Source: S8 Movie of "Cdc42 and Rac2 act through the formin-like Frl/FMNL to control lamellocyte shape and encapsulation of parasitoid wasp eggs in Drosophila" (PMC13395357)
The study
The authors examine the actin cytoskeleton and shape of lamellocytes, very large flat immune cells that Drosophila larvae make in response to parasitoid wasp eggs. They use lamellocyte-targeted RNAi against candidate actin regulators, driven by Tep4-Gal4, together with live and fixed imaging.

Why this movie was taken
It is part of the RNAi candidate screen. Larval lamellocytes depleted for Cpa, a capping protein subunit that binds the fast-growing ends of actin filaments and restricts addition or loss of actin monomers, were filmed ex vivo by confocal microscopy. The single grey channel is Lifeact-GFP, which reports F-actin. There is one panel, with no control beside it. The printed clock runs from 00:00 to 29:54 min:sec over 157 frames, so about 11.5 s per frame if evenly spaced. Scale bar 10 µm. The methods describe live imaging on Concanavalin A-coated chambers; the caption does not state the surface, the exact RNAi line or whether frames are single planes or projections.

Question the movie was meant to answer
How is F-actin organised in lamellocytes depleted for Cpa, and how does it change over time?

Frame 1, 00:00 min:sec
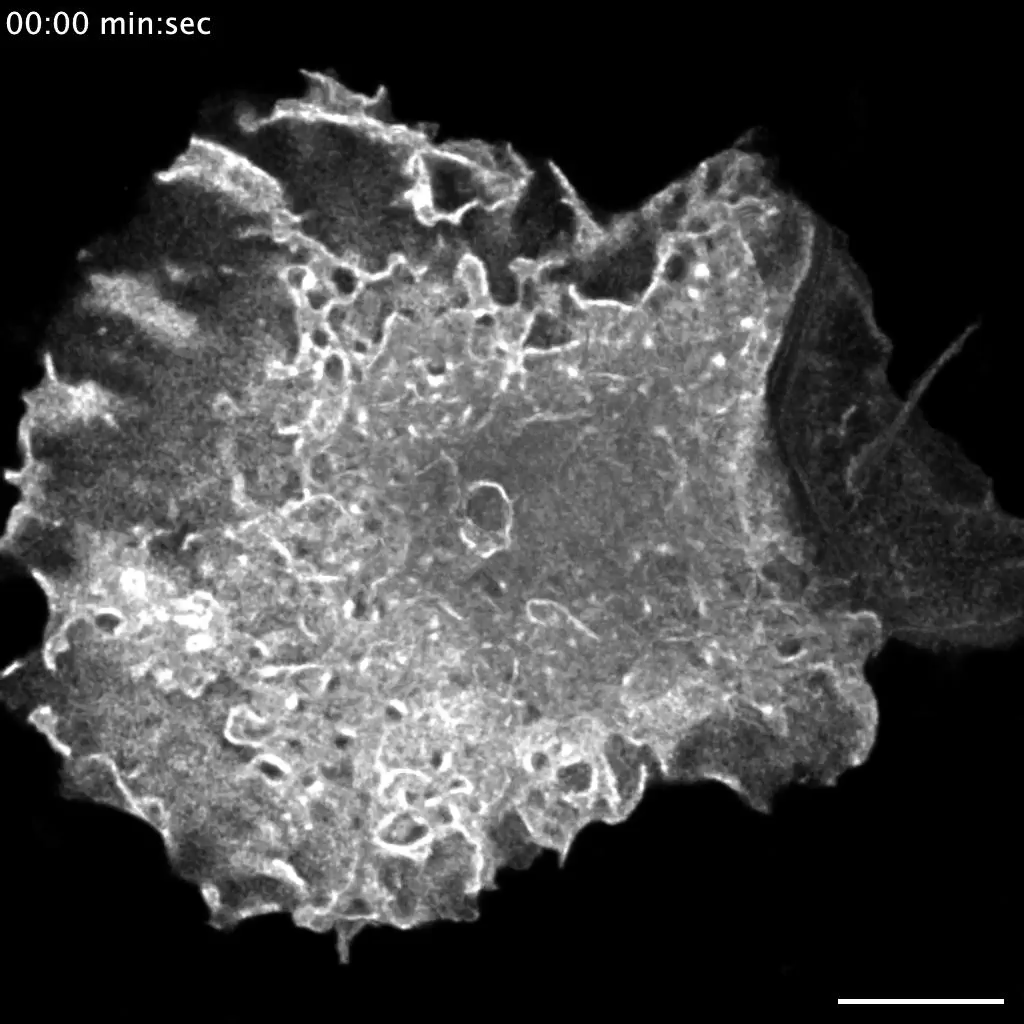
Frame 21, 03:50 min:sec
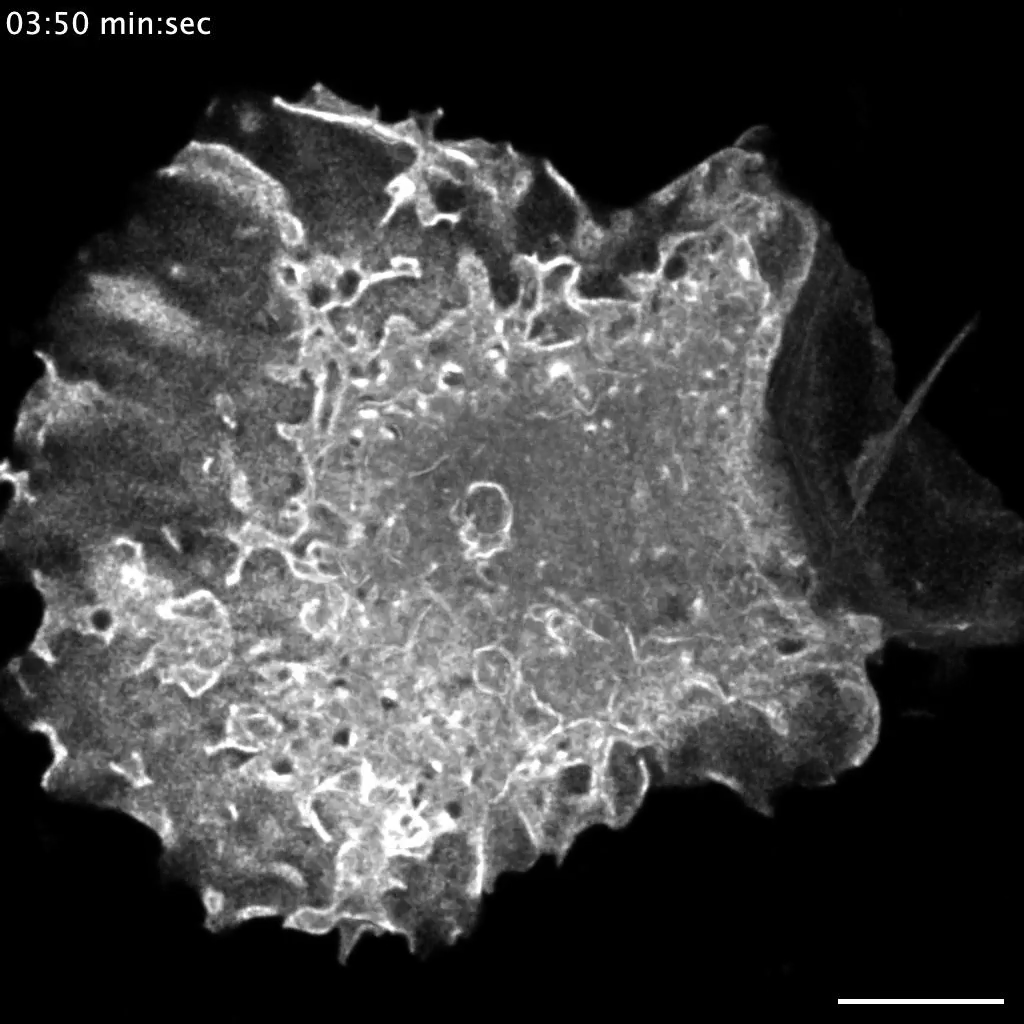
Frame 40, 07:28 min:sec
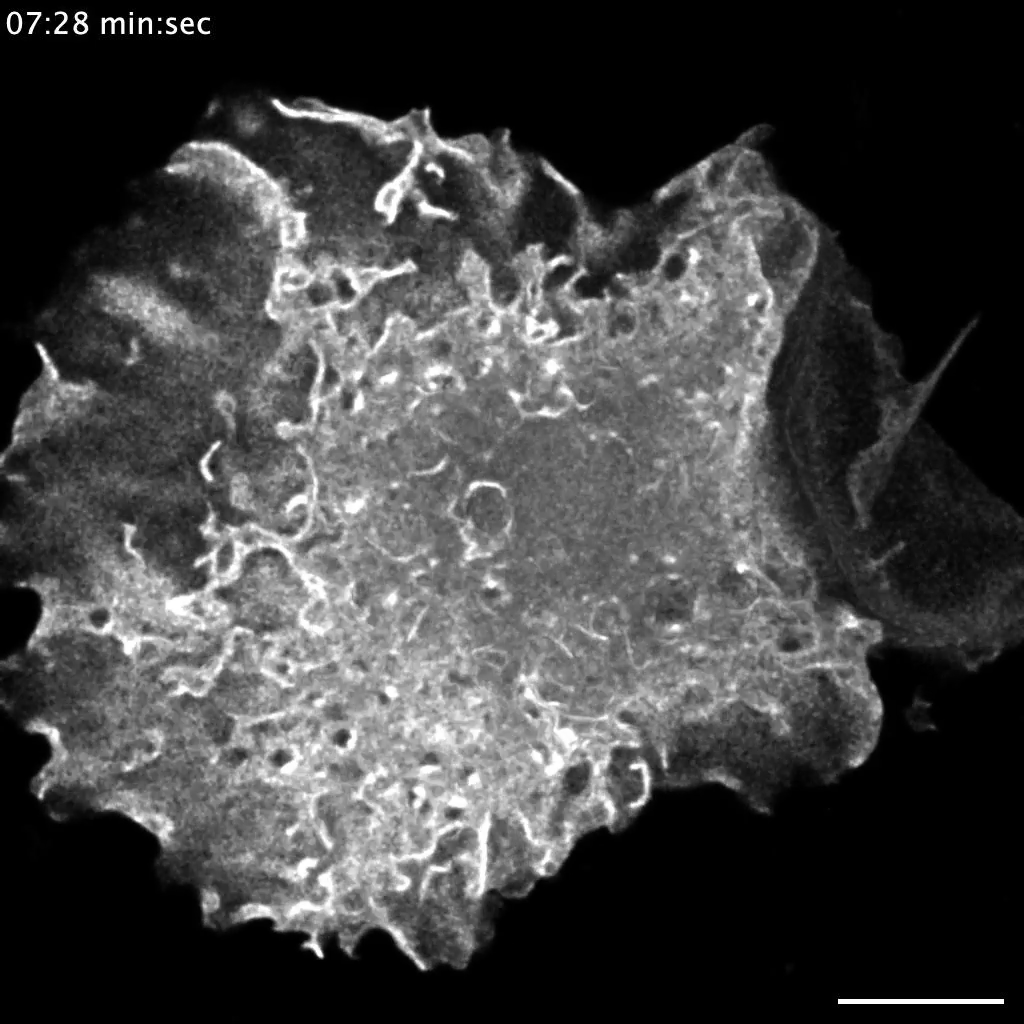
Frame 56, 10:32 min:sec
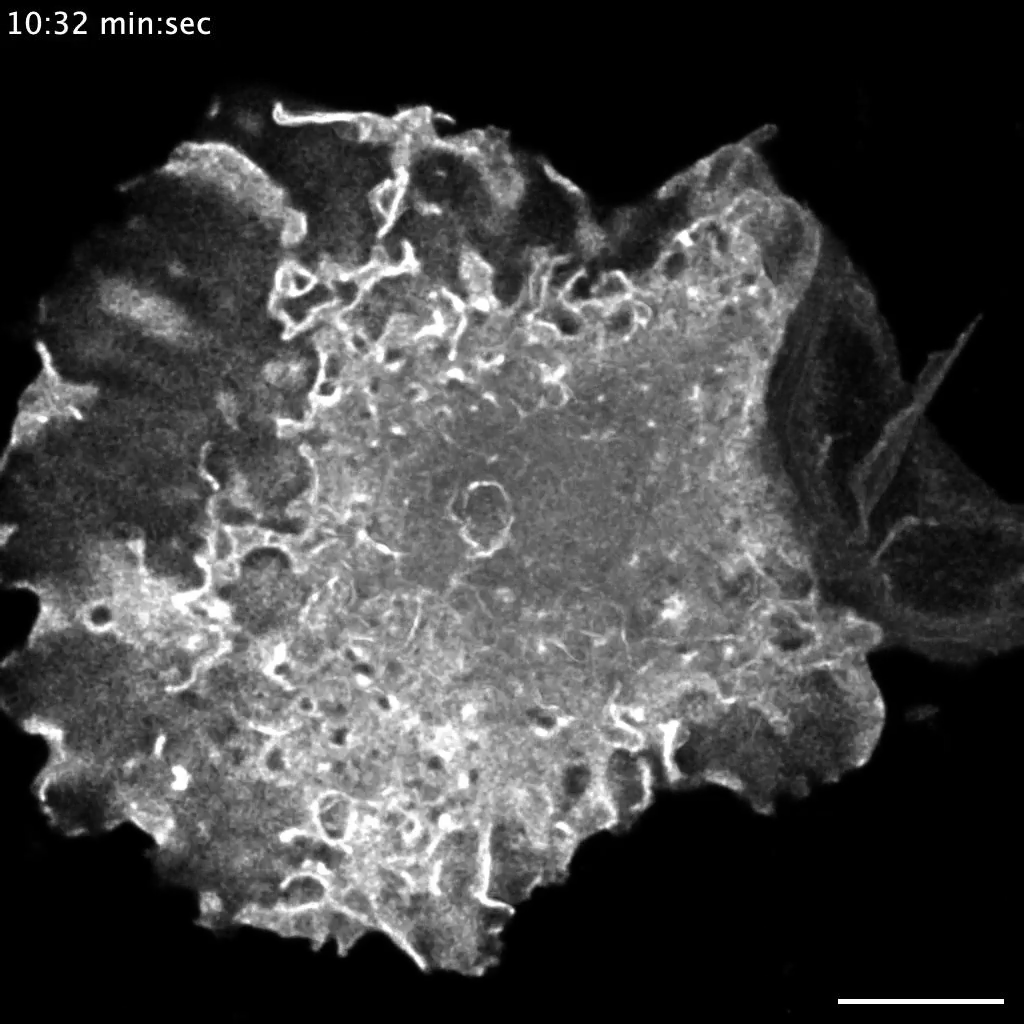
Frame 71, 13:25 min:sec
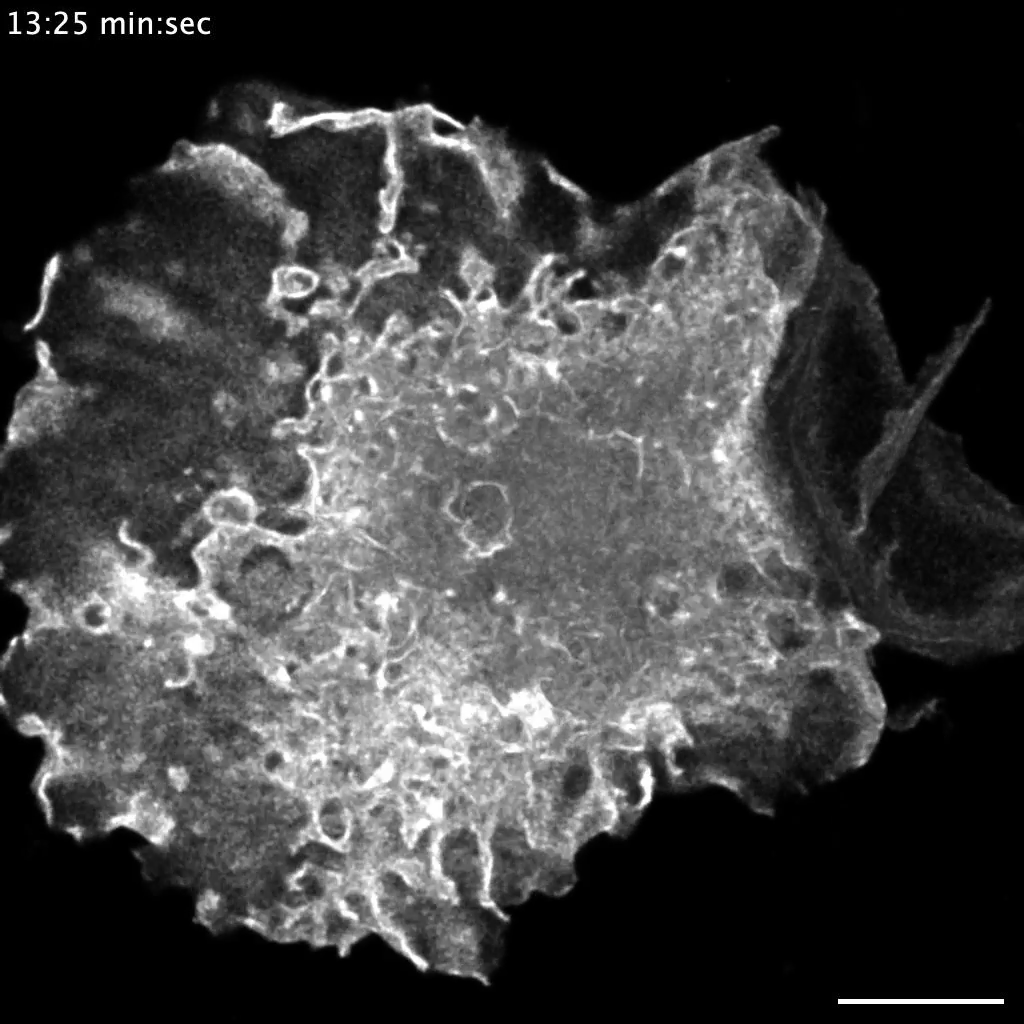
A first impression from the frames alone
A bare 1 µm actin hole persists through the movie and later acquires an actin collar. Seen: one small actin-free hole can be followed at nearly the same place from the first minutes to 29:54. Until about 10 min it is a dark spot with little rim. From about 15:20 it carries a diffuse bright halo, and by 21:16 it is a thick doughnut that stays while neighbouring bundles come and go. The notes say holes persist but not that one matures from bare to coated. Inference: it could be a vacuole or vesicle recruiting an actin coat, a transcellular tunnel or membrane pit, or a fixed adhesion-like site that nucleates actin around it. Poor capping could prolong coat assembly, but no control is shown. If general, it would explain why some rings re-form at one place: the site is a stable object and the ring is its intermittent coat.

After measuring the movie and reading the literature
A lasting hole keeps its actin rim
In one fly immune cell short of capping protein, one micrometre-wide actin-poor hole lasts all 30 minutes; it had a partial actin rim from the start, and a full collar stands out later because the actin around it fades more than the rim does.

What cannot be tested comes first: there is no membrane marker, fluid dye, z-stack or matched control, so what the hole is, why it has actin, and whether Cpa matters remain open. The evidence is one hole in one cell.

The reader proposed that one actin-poor spot in a Cpa-depleted lamellocyte begins bare and later acquires an actin collar, making the spot a lasting object and the ring its intermittent coat.

The lasting object is real. The hole, about 1.1 µm wide, is followed in 157 of 157 frames without a jump, ending about 1 µm from where it began. One other hole also lasts throughout.

The bare-to-coated sequence is not what the pixels show. From frame 1 the rim is brighter than its surroundings, 1.25-fold on average against 0.83-1.09 for random points nearby, as a partial crescent. Later the ring closes relative to its surroundings and contrast reaches 1.57. Yet no rim sector of 12 becomes brighter in absolute terms; the rim falls 11% and the surround 29%. The doughnut is therefore mainly unmasked as the neighbourhood thins. Two results limit this. Excess over the surround grew in all 12 sectors, from 41 to 66 grey levels overall, so some coat assembly is possible. And the rim's relative survival lies only at the 95th percentile of random points.

The early crescent moves along the rim by about 150 degrees at constant radius during frames 9-70, which argues against a bundle merely drifting past. It is not an orbit, and 12 of 47 other tracks gave larger angular changes by the same measure, so nothing special is claimed for it.

My reading (about 60%) is a stable vesicle, vacuole or pit with a patchy actin rim. In S3, without Cpa RNAi, dark spots also last (605 tracks of at least 30 min), mostly without a rim at that resolution, and at two sites rings brighten and dim in place.

The paper already reports dynamic ring-like actin around vesicular structures in this movie and similar rings without Cpa RNAi. Figures 1, 2, 3 and 5 follow no single site over time; the reviewer files gave no text. Actin coats moving as waves around phagosomes are known in macrophages, and CapZ loss increases actin around early endosomes. What is left as new is the single-site time course, a small addition.

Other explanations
1. True maturation by coat assembly: about 17%. For: excess up in 12 of 12 sectors, arc closes. Against: never bare; 0 of 12 sectors brighter.
2. Transcellular tunnel or dorsal pit edged by folded membrane: about 15%. For: dorsal ruffling is the published Cpa phenotype. Against, weakly: core stays at about 60-80 grey levels while outside reads 0; out-of-focus light could do this.
3. Passing bundles or focus change: about 5%. Against: fixed rim radius; sharpness of the cell steady, 0.092-0.098. Local sharpness near A rose slightly (0.077 to 0.086-0.091), so a small focus contribution is not excluded.
4. Bleaching or display scaling alone: about 3%. Field mean fell about 12%, less than the local surround.

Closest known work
Nearest: PMC13395357 (source; passages opened): same rings around vesicular structures in this very movie. Left as new: following one hole through time, its early partial rim and late closed relative collar.
PMC2920849 (passages opened): F-actin repeatedly assembles on Cryptococcus phagosomes in macrophages, moving in waves or ruffles around the phagosome and forming a cage. Same: lasting compartment, moving coat. Differs: mammalian cells, known cargo.
PMC8654373 (passages opened): CapZ knockout raises F-actin density around early endosomes in HeLa cells. Same: capping protein limits actin around vesicles. Differs: small RAB5 endosomes, no 30-min 1 µm hole.
PMC5490010 (abstract only): actomyosin cable around transendothelial tunnels; precedent for the tunnel rival.
PMC7349765 (abstract only): wasp venom causes actin aggregation around vacuoles in Drosophila plasmatocytes.

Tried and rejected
First script failed on an import and was redone. Orbiting: withdrawn. A correlation measure made A the strongest of 69 tracks (60 of 69 below 10 degrees per 10 frames), but a phase measure put 12 of 47 others above 180 degrees against A's 147-157; that measure also inflates noisy tracks, so it cannot establish rotation elsewhere. Patches at holes B and C shift both ways. Rim as specially retained: borderline only. Splicing, drift, bleaching as full explanations: rejected. S3 ring at x253,y442 as a control bare-to-coated case (0.79 to 1.04): not counted, since a dark gap and cell edge first covered the site. Strict periodicity of the S3 flashing ring: only a weak autocorrelation hump near 14 min, not claimed. S3 spots had rim/surround medians of 0.95-1.0 (576 tracks), so most lack a rim; not a fair Cpa comparison (coarser pixels, about 1 min frames, unselected spots).

